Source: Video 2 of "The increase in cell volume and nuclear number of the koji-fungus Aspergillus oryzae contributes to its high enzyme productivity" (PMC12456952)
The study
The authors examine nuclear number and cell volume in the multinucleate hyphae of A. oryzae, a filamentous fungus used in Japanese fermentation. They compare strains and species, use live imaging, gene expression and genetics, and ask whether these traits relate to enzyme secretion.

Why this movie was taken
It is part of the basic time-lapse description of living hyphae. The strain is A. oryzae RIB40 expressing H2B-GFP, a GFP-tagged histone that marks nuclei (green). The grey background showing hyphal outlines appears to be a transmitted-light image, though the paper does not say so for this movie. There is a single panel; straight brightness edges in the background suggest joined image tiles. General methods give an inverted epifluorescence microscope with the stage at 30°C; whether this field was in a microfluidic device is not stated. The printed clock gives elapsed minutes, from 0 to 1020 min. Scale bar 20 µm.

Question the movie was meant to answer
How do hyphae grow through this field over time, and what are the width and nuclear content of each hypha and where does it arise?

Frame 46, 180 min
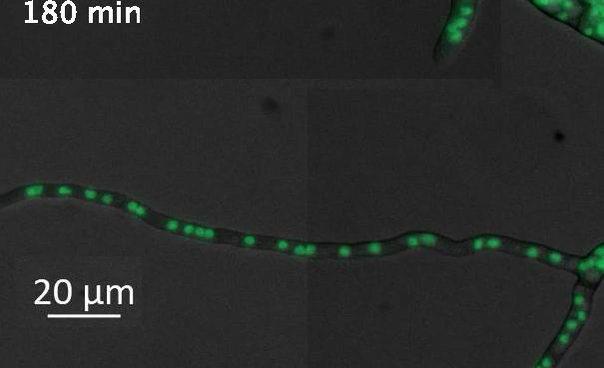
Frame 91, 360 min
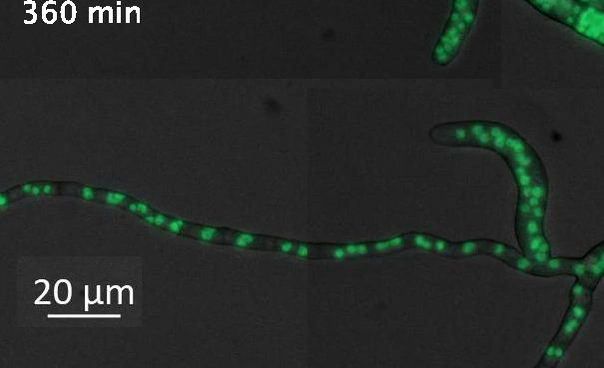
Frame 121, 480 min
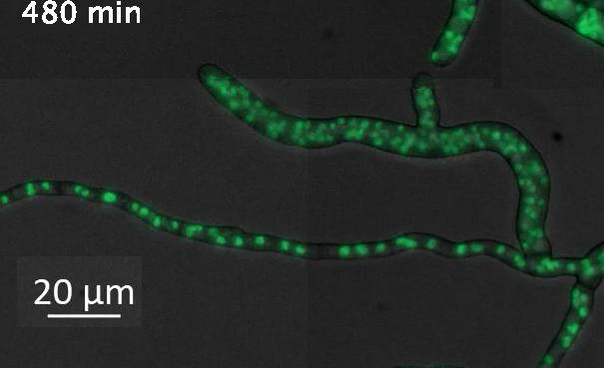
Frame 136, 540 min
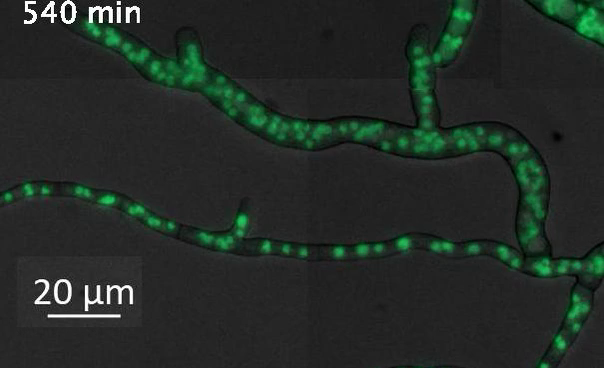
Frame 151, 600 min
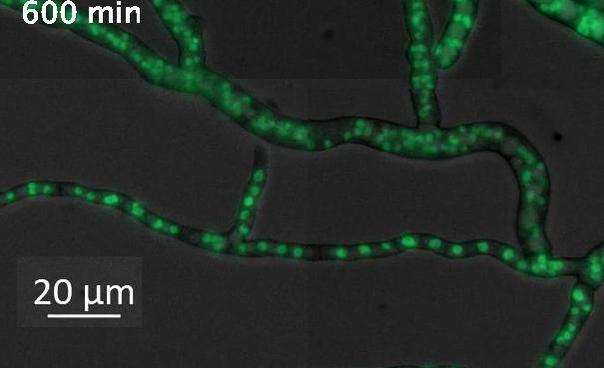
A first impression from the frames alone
A 4-5 µm hypha gives rise in one step to an 8-9 µm branch with nuclei several abreast. Seen: the wide tube is wide almost from emergence (240-300 min) and fills with nuclei side by side, while its parent stays thin with nuclei mostly in single file. Laterals formed later on the same parent are only 3-4 µm wide. The change is therefore a discrete switch at one branch site, not gradual thickening along a shaft. Inference: a local decision (amount of secretion or wall softening, nuclear supply at the site, or age of the compartment) sets a new hyphal state, which that tube then largely keeps. Width is already high at 300 min, before the later large rise in nuclear number, so a very high nuclear count is probably not needed to start widening.

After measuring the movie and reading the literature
Thin koji hypha sprouts a thick, nucleus-packed branch
In this movie one of three side branches of a thin koji-mould filament grew much wider than its parent and held two to three times as many nuclei per length by nuclear signal, while the two later branches stayed thin; the source paper already shows this very branch.

What could not be tested comes first: nothing here labels vesicles, wall or turgor, and there are too few branches for a width distribution, so the cause of the wide branch and the claim of a discrete switch remain untested.

What is seen is clear. Of three laterals on one thin Aspergillus oryzae hypha, one became wide. The parent is 4-5 µm across. At 240 min it carries a bump over one nucleus; at 300 min there is an 18 µm branch, 7.3-7.8 µm wide; by 360 min most of its shaft is 8-9 µm, with nuclei several abreast. The two later laterals are about 3-4 µm. Walls are sharp, so focus is not the cause.

Several measurements weaken the 'one step' reading. There are only 18 distinct time points, one per hour. Fixed positions on the branch went on widening, from 6.7-8.4 to 7.7-9.9 µm. The other arm of the original fork is intermediate, about 6-6.5 µm. The wide branch was also the earliest and most proximal, so age and position are confounded with any local decision.

The first reader argued that width came before the rise in nuclei. This movie does not show that: nuclear signal per µm was already at its plateau at 300 min, 2.9 times the parent, and the later rise is mostly elongation. Per estimated volume the branch equalled its parent at 300 min and then fell to 0.53-0.65 times.

Video 3, at 5-min steps, tests the order better, on three buds. The one thick bud was about 7 µm across near its base at 35 min while empty; nuclei entered at 40 min. Two thin buds were about 2.5-3 µm by eye while empty. But the thick bud was only 4.8 µm wide higher up at entry and kept widening to 9 µm, and nuclei had gathered beneath it beforehand. Just before entry the nuclear area at all three sites was similar (17-18 µm²), which speaks against nuclear supply as the setter of width without excluding it.

The main finding is not new. The source paper states that thick hyphae emerge by branching from thin ones, shows this branch as Fig. 2A, and plots nuclear number and widths in Fig. 2C, F and G; Fig. 6A draws a wide, empty bud that later fills. It also reports that weakening the wall with calcofluor white did not thicken hyphae. The nearest other paper opened had linked width and nuclear number over culture time. Only the bud-width timing is left, from three buds.

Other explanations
1. Local nuclear supply sets width (about 25%, not excluded). For: in Video 3 nuclear area within 5 µm of the thick site rose from 14.7 to 23.1 µm² over 20 min while the bud was empty, against 8-14 and 10-15 µm² at the two thin sites at 15-20 min. Against: just before entry the sites were alike (thick 18.4, thin 18.2 and 16.8 µm²), and one thin site later reached 22-27 µm² without becoming thick. 1 thick versus 2 thin sites.
2. Gradual thickening of an initially thin branch (about 10% as the main cause). For: later widening; the first hour is unseen here. Against: 7.3-7.8 µm at 300 min, never seen at 4 µm.
3. Flattening in a shallow device exaggerates width (about 20% as a contributor, under 5% as the whole effect). For: the 2D device is 4-5 µm high and the thick TEM section is oval; whether this movie used it is not stated. Against: nuclear GFP per length is also 2-3 times higher, and a later branch goes far out of focus.
4. Focus or overlap (under 3%): walls sharp and continuous with the parent at 300-480 min.
5. Position or age: the wide branch was first and about 13 µm from the fork, the thin ones later and more distal. Fully confounded with one parent; cannot be tested here.

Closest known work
PMC12456952 (source, opened): same event, same movie, same idea of wall loosening at the branch site. Left over: only the timing of bud width against nuclear entry, measured here on 1 thick and 2 thin buds of its Video 3.
PMC7275602 (opened, keyword passages), nearest other paper: same species, 2020; hyphal width and nuclear number rise together over 1-3 days, 3-6 µm at 24 h and more 7-10 µm hyphae at 48 h. The passages read do not show origin by branching.
PMC6972715 (opened, keyword passages): bimodal glaA-GFP expression between A. oryzae hyphae, kept by Woronin bodies; hypha-level states, not width.
PMC8092280, PMC9882835: search results only, not opened.

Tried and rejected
Blob counts of nuclei: undercounts, replaced by GFP per length. Automated chords of the thin buds: thin1 failed on the tilt and thin2 was unstable; eye readings from rotated crops used. Edge widths at several parent positions and some times of the other fork arm: unstable low values discarded. The first reader's argument that width precedes the later rise in nuclear number: rejected for this movie, since signal per length is already maximal at 300 min. Late apparent widening of the parent near x300 and x490 to about 6 µm: counts against a parent that stays thin to the end, but not pursued; a blurred branch crosses near x300.

